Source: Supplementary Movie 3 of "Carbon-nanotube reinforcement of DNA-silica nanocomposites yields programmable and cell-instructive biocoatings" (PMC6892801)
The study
The authors make soft gels in which silica nanoparticles and carbon nanotubes are linked by enzymatically grown DNA, vary the composition, and test how cells behave on or in them. The DNA can carry cutting sites for restriction enzymes.

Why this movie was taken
It is part of the microfluidic test of one composite, SC25 (silica to nanotube primer-particle mass ratio 25:1), coating the bottom of a flow channel. Human MCF7 breast cancer cells expressing eGFP-tagged EGF receptor, located in the cell membrane (green), were left to settle without flow for 2 h. Medium was then pumped through at 57.4 µL/min, medium containing the restriction enzyme BstEII-HF was passed through for 30 min, and plain medium followed. Magenta is probably the composite (it is in another figure; not stated for this movie). Fluorescence microscopy, single panel, one frame every 10 min, 36 frames; the movie starts at the authors' t = 0. No clock is printed, and the frame at which enzyme enters is not marked. Scale bar 50 µm.

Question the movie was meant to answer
How do the cells and the coating behave under flow before and after the enzyme treatment?

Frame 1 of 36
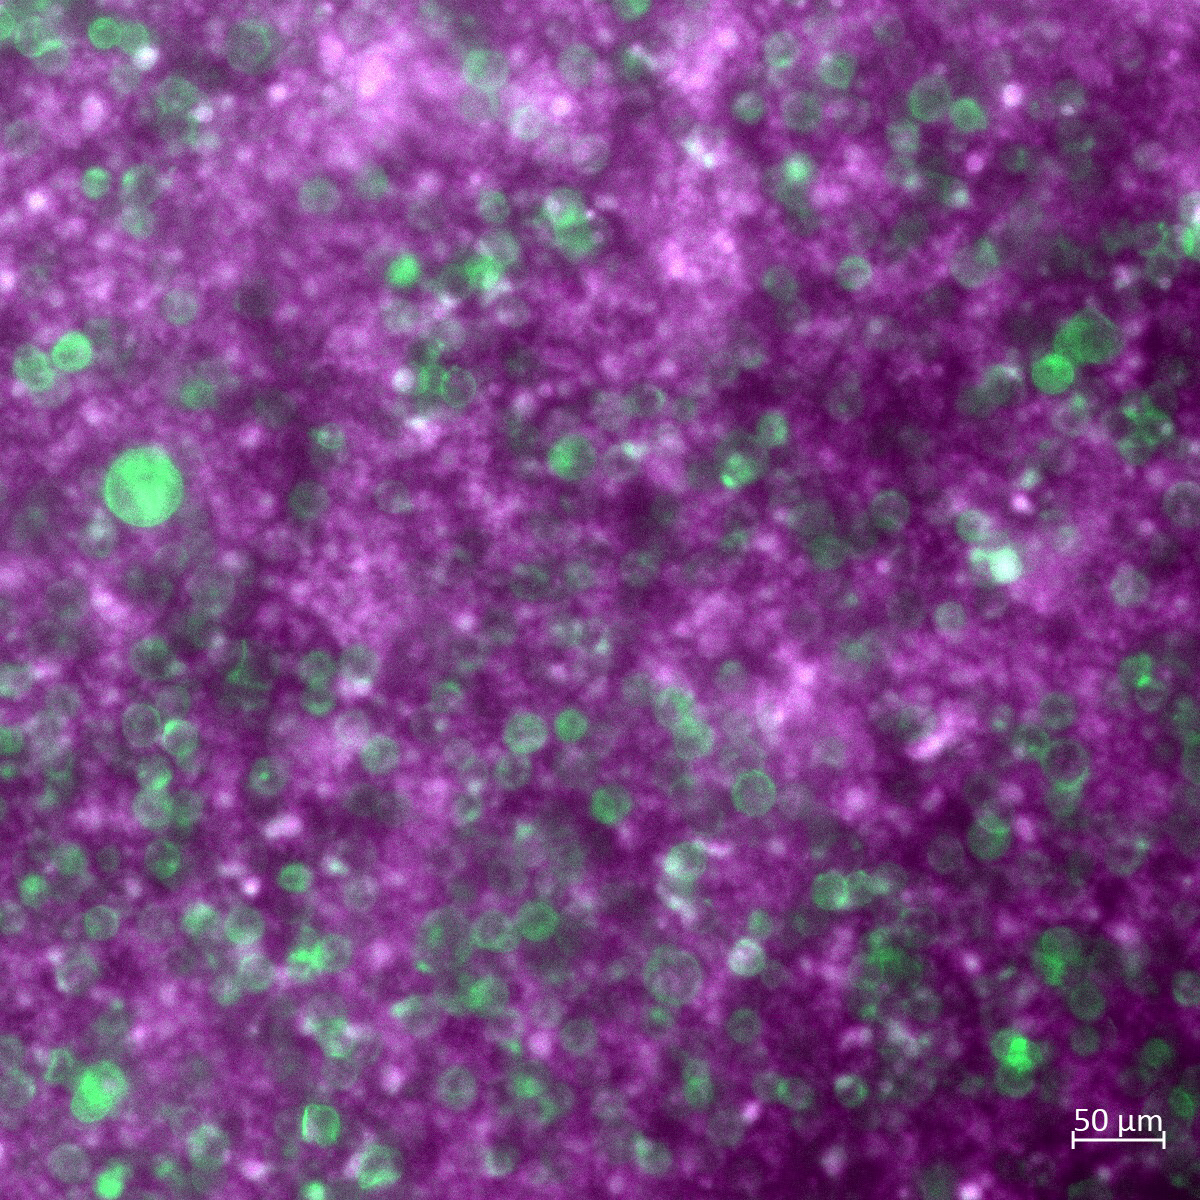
MCF7 cells, an epithelial breast cancer line, are resting on a soft gel whose silica particles and carbon nanotubes are held together by DNA. The EGFR-eGFP reports the plasma membrane plus any receptor inside the cell. On adhesive surfaces such cells normally engage integrins, probably here through proteins adsorbed from medium or secreted by the cells, then build actin-rich contacts and flatten, while E-cadherin joins neighbours into islands. Flow tests how firmly cells and gel hold. BstEII cuts double-stranded DNA at its recognition sequence, so if the composite carries that site, the enzyme should sever the gel's links and could free cells without digesting their adhesion proteins, as trypsin would.

At this start, the cells are settled but hardly spread: most are round, about 15–25 µm across, with EGFR outlining a smooth rim. Some touch in pairs or small clusters, with brighter signal where two membranes meet. Cells differ greatly in brightness, probably from uneven expression and different depths, since many are blurred. One very bright cell about 40 µm wide may be polyploid or swollen. The presumed composite forms a continuous but lumpy layer, apparently intact. Roundness alone cannot show how strongly the cells are attached; their response to flow will.

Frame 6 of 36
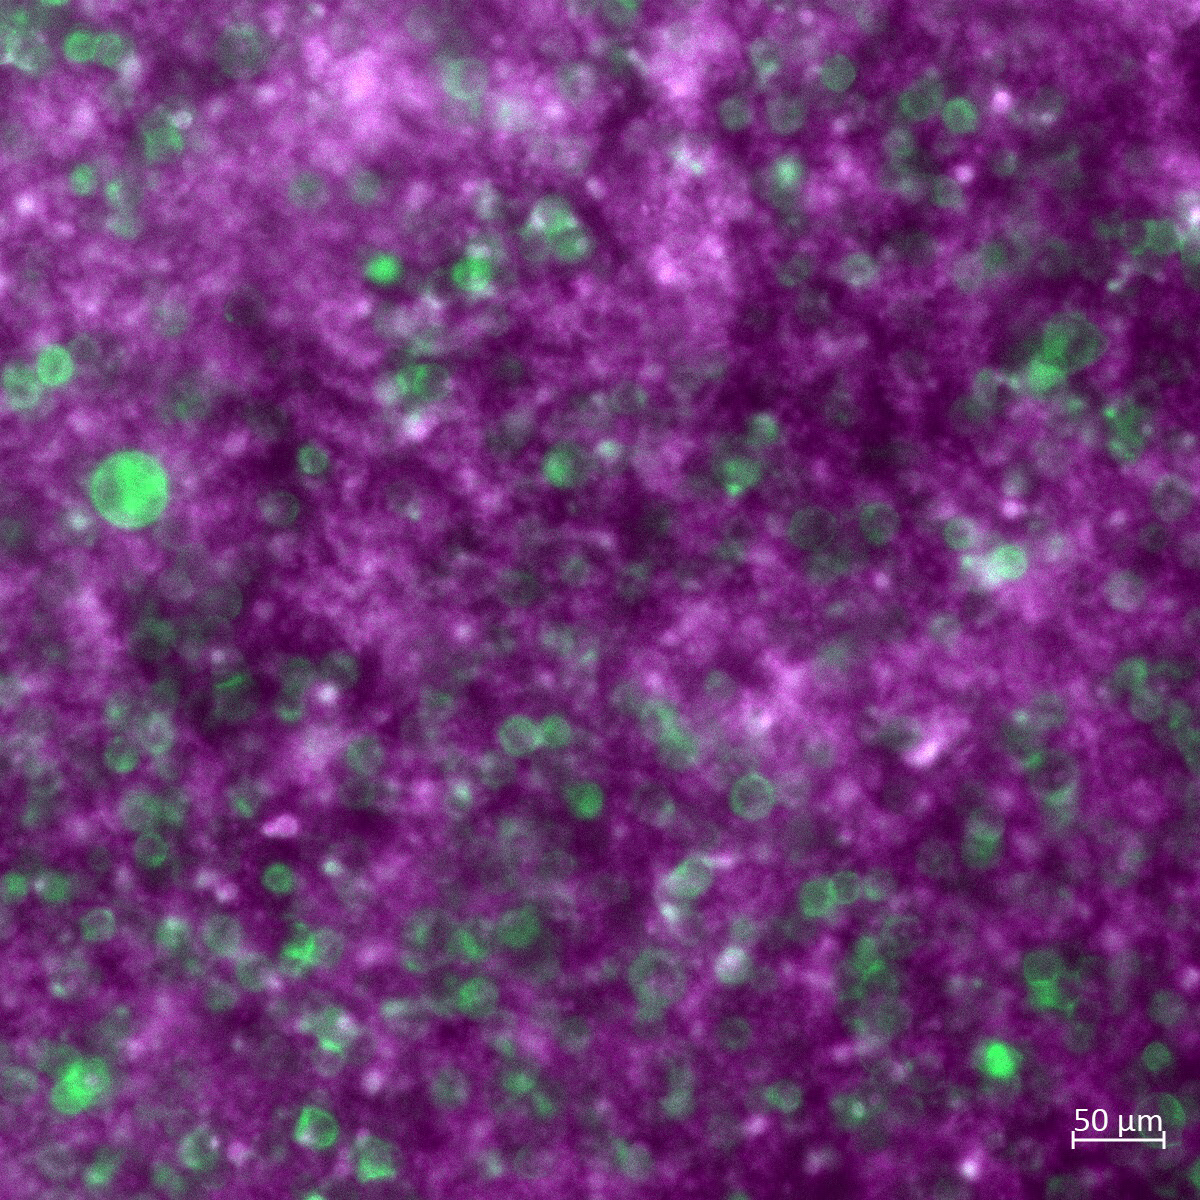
The cells stay on the coating for these 50 minutes, showing that its links and the cell contacts withstand whatever flow they have met. Whether enzyme has entered is unknown, but there is no mass release. What does happen is a small shared slide: cells and the composite around them move together by about 7 µm in nearly the same direction, mostly in the first 40 minutes, and then stop. The cells are therefore riding their support rather than crawling over it. The gel may be settling or yielding a little as flow loads it, although sample or stage drift would look similar. Smaller differences between neighbours suggest that individual cells also shuffle on an uneven bed.

Contacts are also changing: two neighbours that began slightly apart now touch, perhaps a first step toward E-cadherin adhesion. EGFR still outlines mostly round cells, so spreading remains poor. A soft gel that resists actomyosin pulling only weakly, few adhesion ligands, or simply too little time could each explain that; on the authors' dried SC50 surface, many cells flatten only after about five hours. Both labels dim over the first 40 minutes and then level off, which fits a small focus change or settling better than steady bleaching, so the broader dark patches need not mean lost gel. The giant cell persists, with an EGFR-poor compartment, perhaps its nucleus or a vacuole, more distinct.

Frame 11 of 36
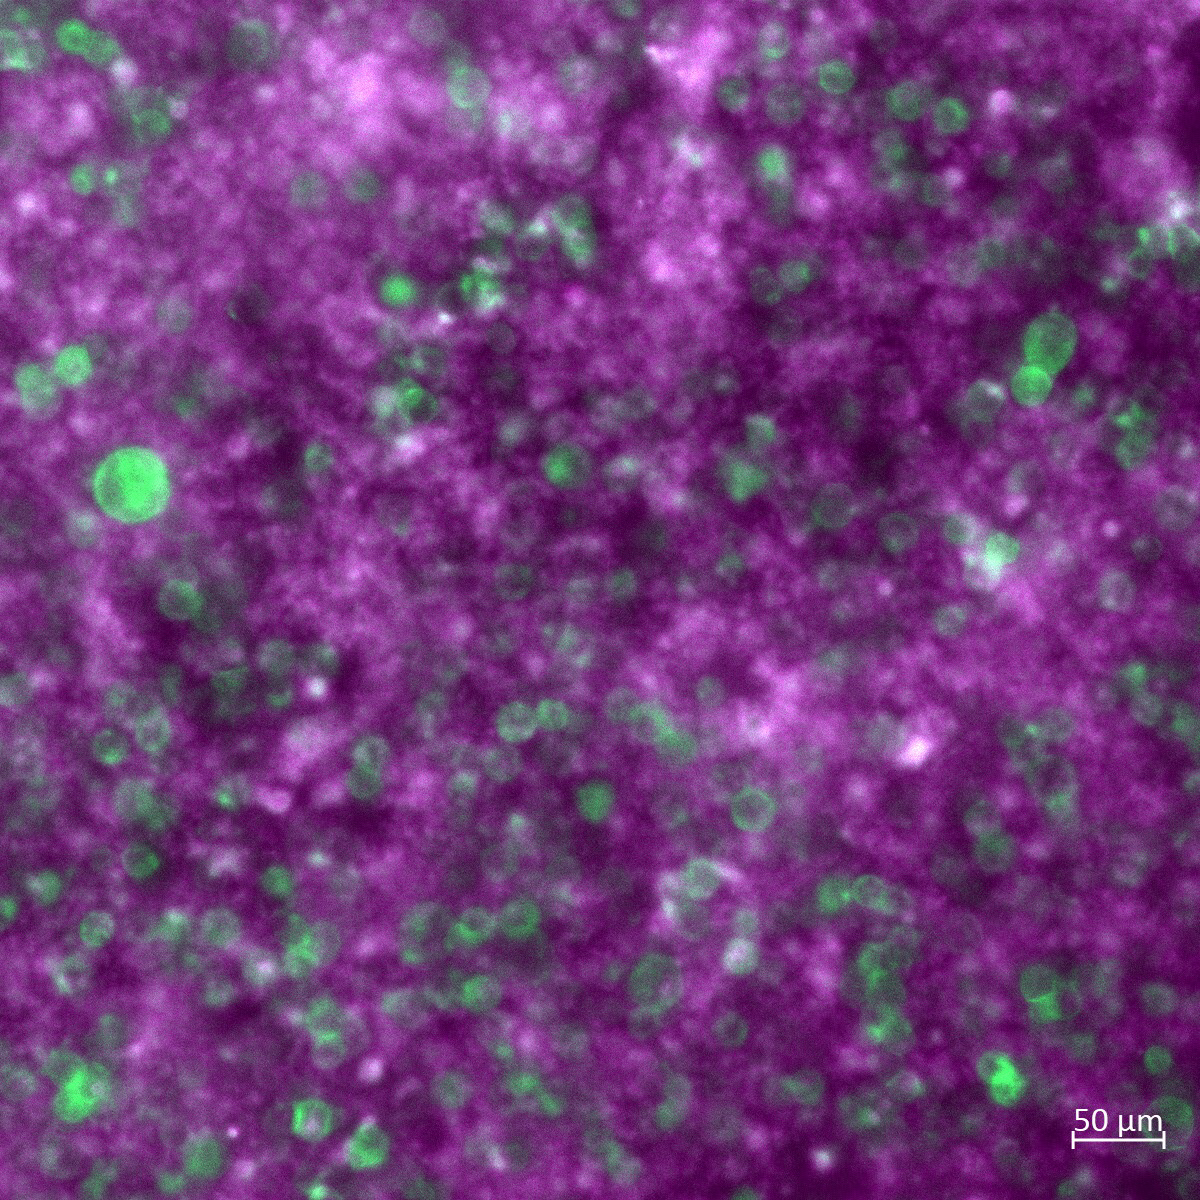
The cells still hold to the coating and are rearranging locally rather than being carried off. The shared slide of the earlier interval has stopped, and over these 50 minutes cells shift typically 2–9 µm, about half of them less than 5 µm, in all directions: one bright pair moves about 10 µm sideways while the giant cell barely moves. Uniform drag should bias cells downstream, so local traction and an uneven, yielding gel probably contribute. The large composite masses stay in place, but a few small bright lumps move, suggesting weakly anchored fragments; nothing yet marks enzymatic release.

One large cell has a restless outline: its membrane swells into a broad bulge at 60 and again at 90 minutes and is smooth at 70 and 100. Blebbing, in which cortical contraction drives membrane outward, would act this way in a rounded, weakly spread cell, although an overlapping neighbour could mimic it. The smaller round cell against it looks sharply separate at 100 minutes, as it did at the start and at 20 minutes, so it is probably passing in and out of focus rather than newly forming a contact. Elsewhere cells form short rows, consistent with cell–cell adhesion, although E-cadherin is not labelled. EGFR still outlines mostly round cells, so these attachments have not produced broad spreading in 100 minutes of recording.

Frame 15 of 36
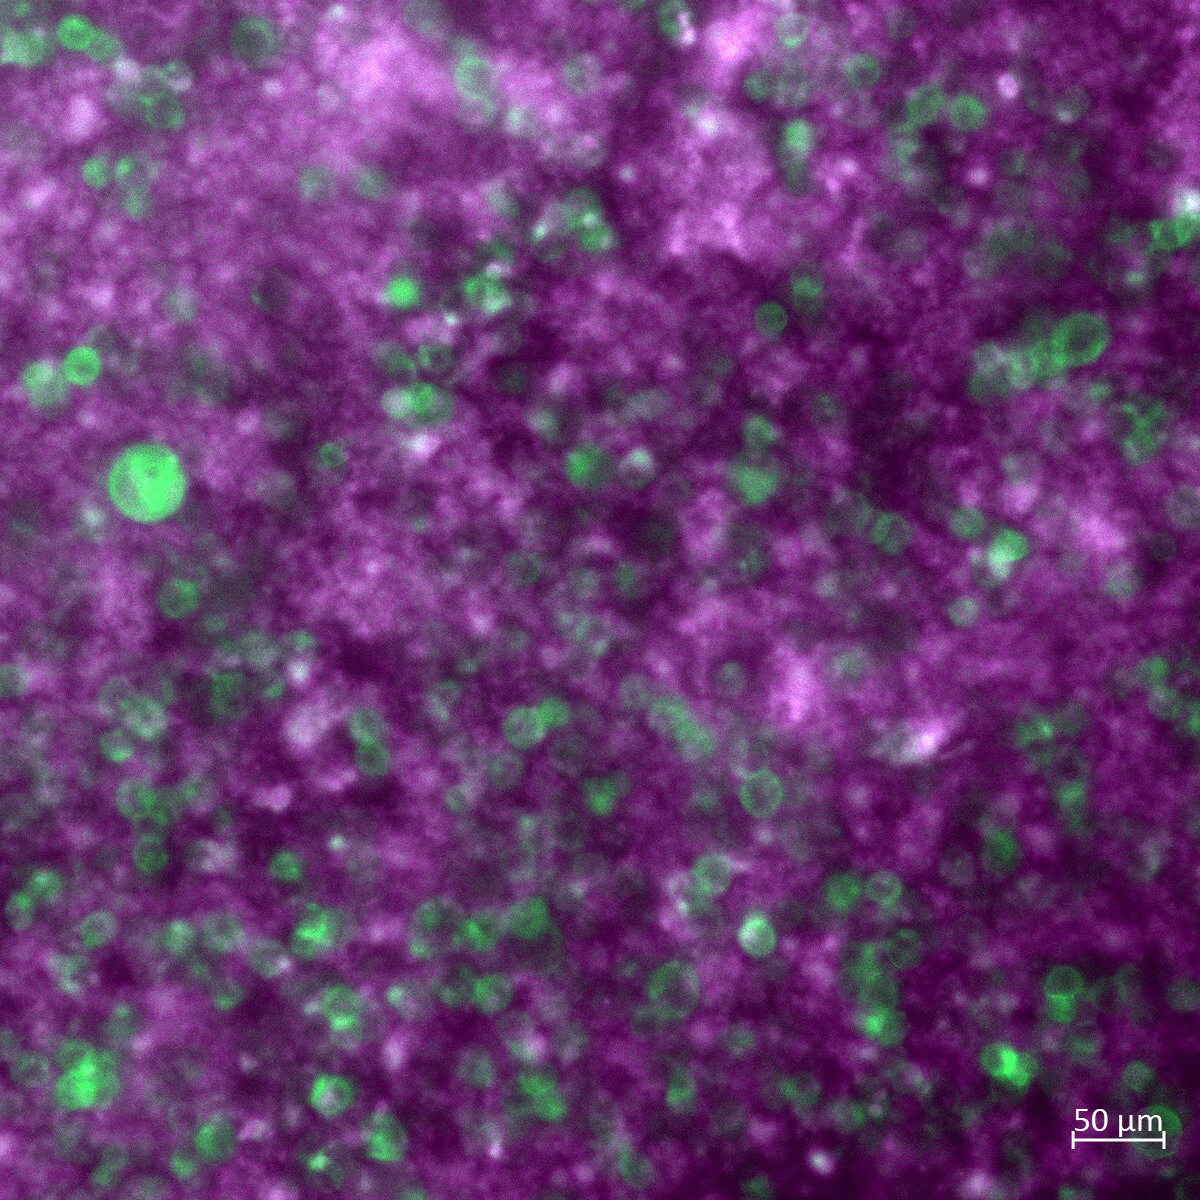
The gel is moving again as a connected sheet, carrying cells with it instead of shedding them. After little net movement between 50 and 120 minutes, most cells shift roughly 3–12 µm, largely in one shared direction, over the next 20 minutes. Neighbouring composite masses move the same way, while one lump in the lower field stays within about 2 µm, so this is not a simple stage shift. Displacement varies across the field, implying that the coating is sheared or stretched. The shared direction is nearly opposite to the slide of the first 40 minutes, and the giant cell is back within about 3 µm of where it began. The sheet may therefore be yielding to drag as its DNA links weaken, by enzyme cutting or slow mechanical failure, or it may be recoiling as flow is changed; this step alone does not tell them apart.

The darkest parts of the composite deepen while EGFR stays equally bright, so the gel is probably thinning or opening locally. One composite lump draws out fine tails, as a partly anchored fragment pulled by flow might. Gel movement also repacks cells: the large cell and its neighbours swing into a tilted row, and two separated cells come into contact. No mass release is visible, and cells remain round, so cell–gel attachment is outlasting the gel's shape.

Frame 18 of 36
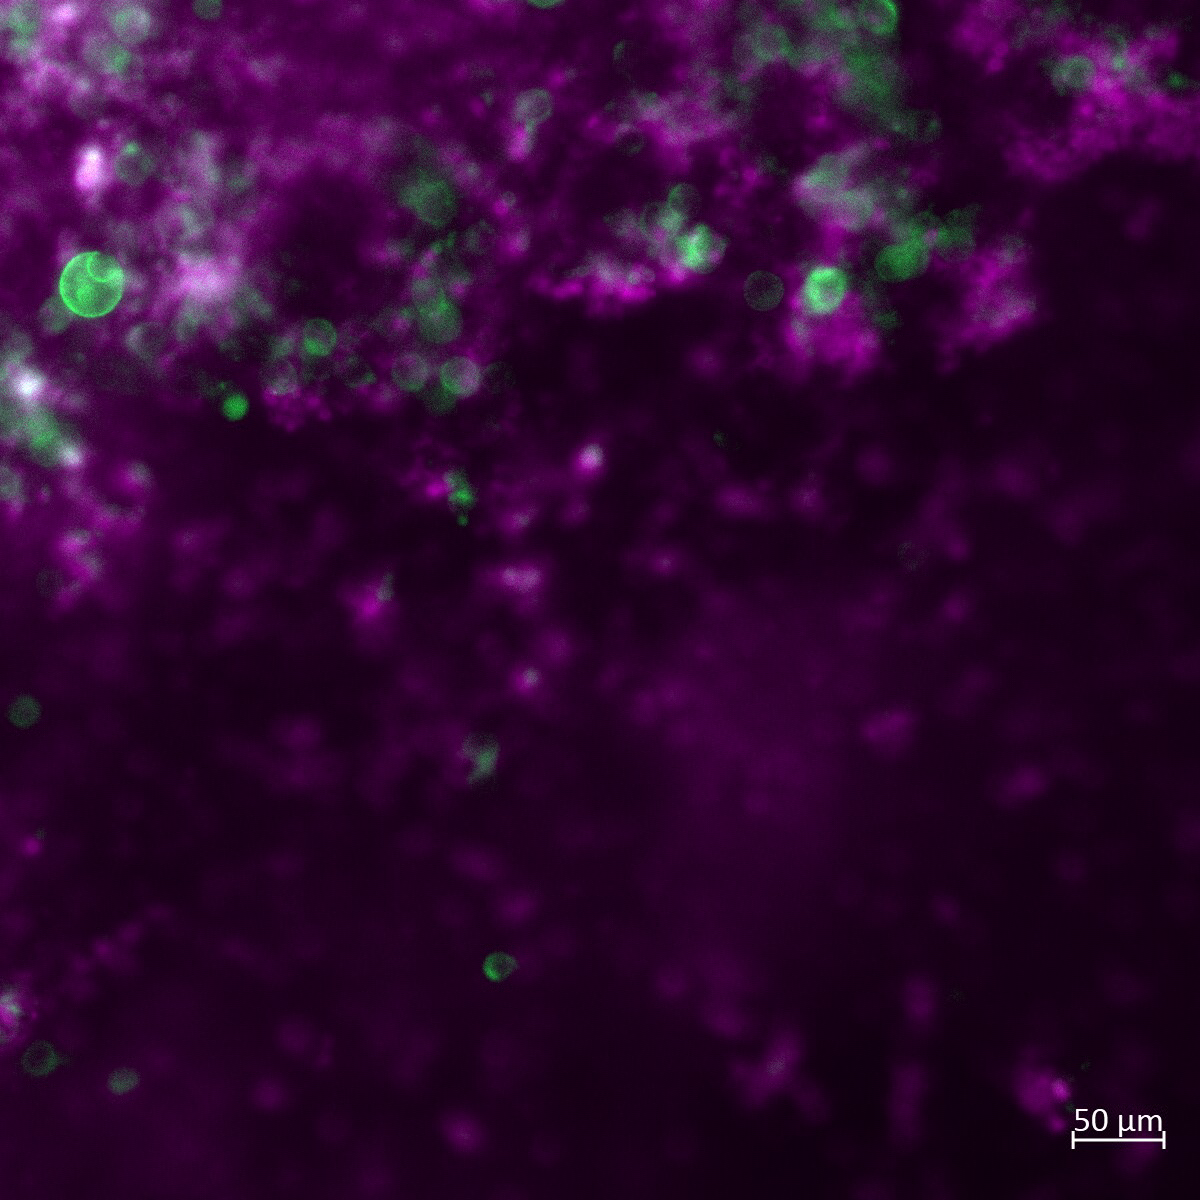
The coating fails and takes most of its cells with it. The connected creep speeds up first, past any simple return to the starting position: the giant cell, riding with its neighbours, moves about 12 µm, then 31 µm, then roughly 82 µm in successive 10-minute steps. The last step swings about 60° from the one before, as though the sheet pivots once part of its anchorage is lost. Between 160 and 170 minutes the sheet tears, leaving a ragged gel edge with clustered cells and only scattered composite lumps and a few cells where the layer had been.

This runaway yielding fits BstEII cutting enough DNA links for the network to lose its connectivity, after which drag pulls it apart; restriction enzymes degrade other DNA hydrogels in this sequence-specific way (PMC13439265). The absence of loss for more than two hours supports this, but without an enzyme mark, purely mechanical failure remains possible. Cells stay with the remaining gel fragments, so the gel probably broke before most cell–gel contacts did.

EGFR still outlines intact round rims, arguing against widespread lysis. In the giant cell, now in sharp focus, a curved EGFR-rich membrane bounds a pocket about 18 µm wide that meets the cell's edge, on the other side from the EGFR-poor compartment seen earlier. That fits a vacuole, or a neighbour indenting or entering the cell (entosis occurs in stressed MCF7 cells, PMC9402552). It may not be the same structure as before unless the cell has rolled, and the earlier one could still be the nucleus.

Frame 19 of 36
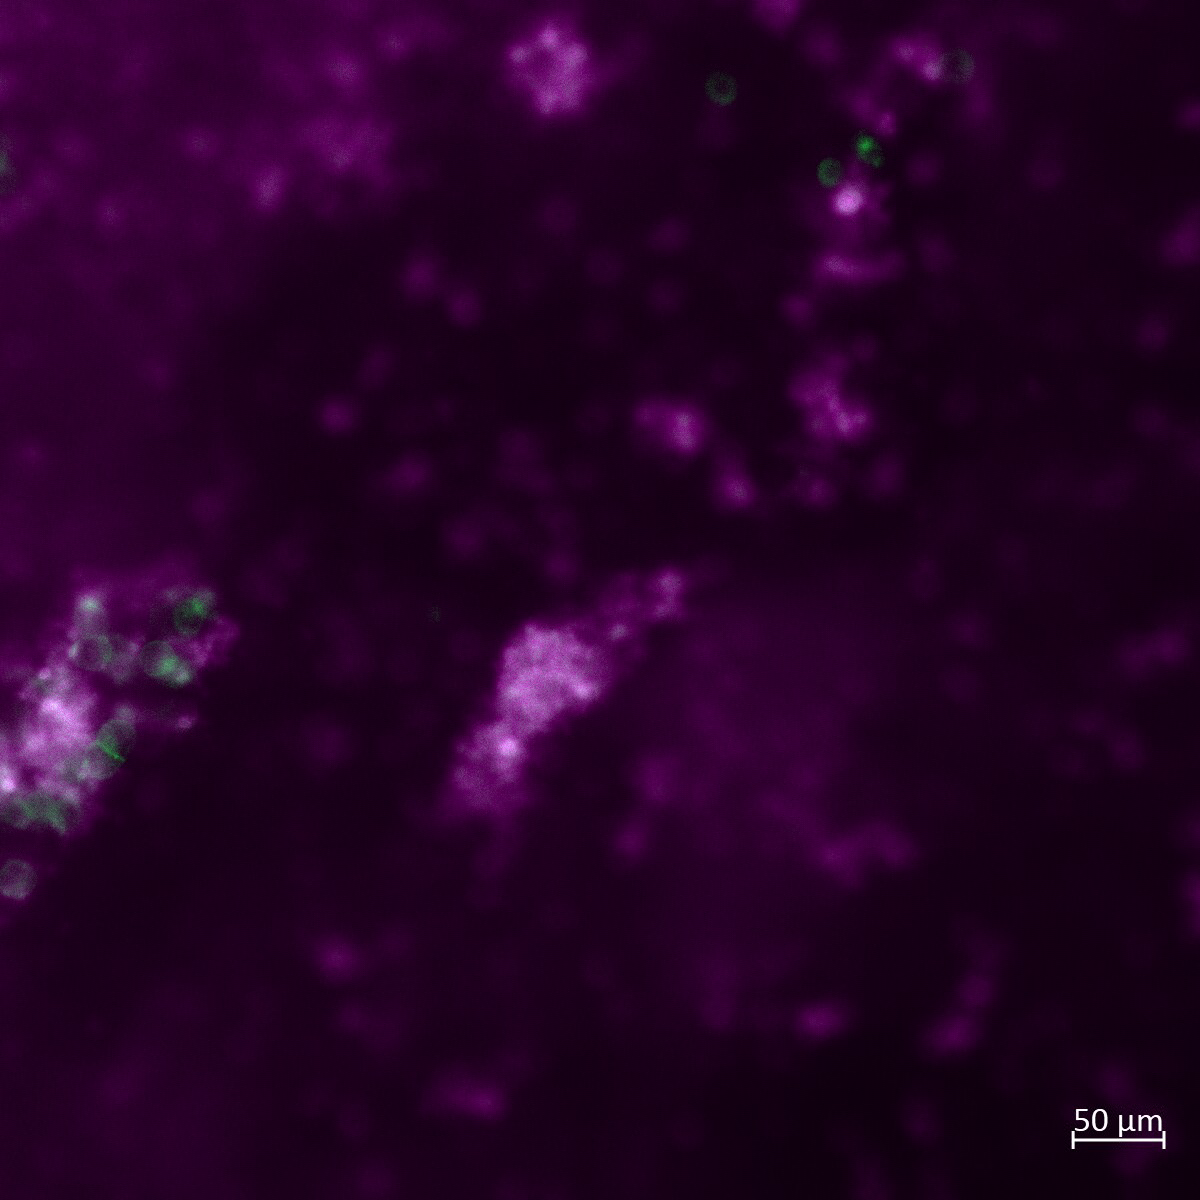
The coating has now gone from a torn sheet to isolated pieces, and the field has lost most of its cells. The gel edge and clusters seen 10 minutes earlier, including the giant cell, are gone, leaving a handful of separate cells and scattered composite lumps, few of which match earlier ones. Two dense fragments occupy ground that had been nearly bare, so they probably came from coating upstream and snagged here. One carries roughly ten cells; the other, about 190 µm long, shows no obvious cells.

Such loss after a long hold is what BstEII cutting of the DNA links would produce, though a sheet torn by flow alone would break up in the same way. The surviving fragments suggest incomplete cutting, or nanotube and silica contacts that need no DNA. On the cell-bearing raft, two cells share a straight, EGFR-rich border, probably two membranes pressed together, so cell–cell and cell–gel attachments can outlast the gel's original anchorage.

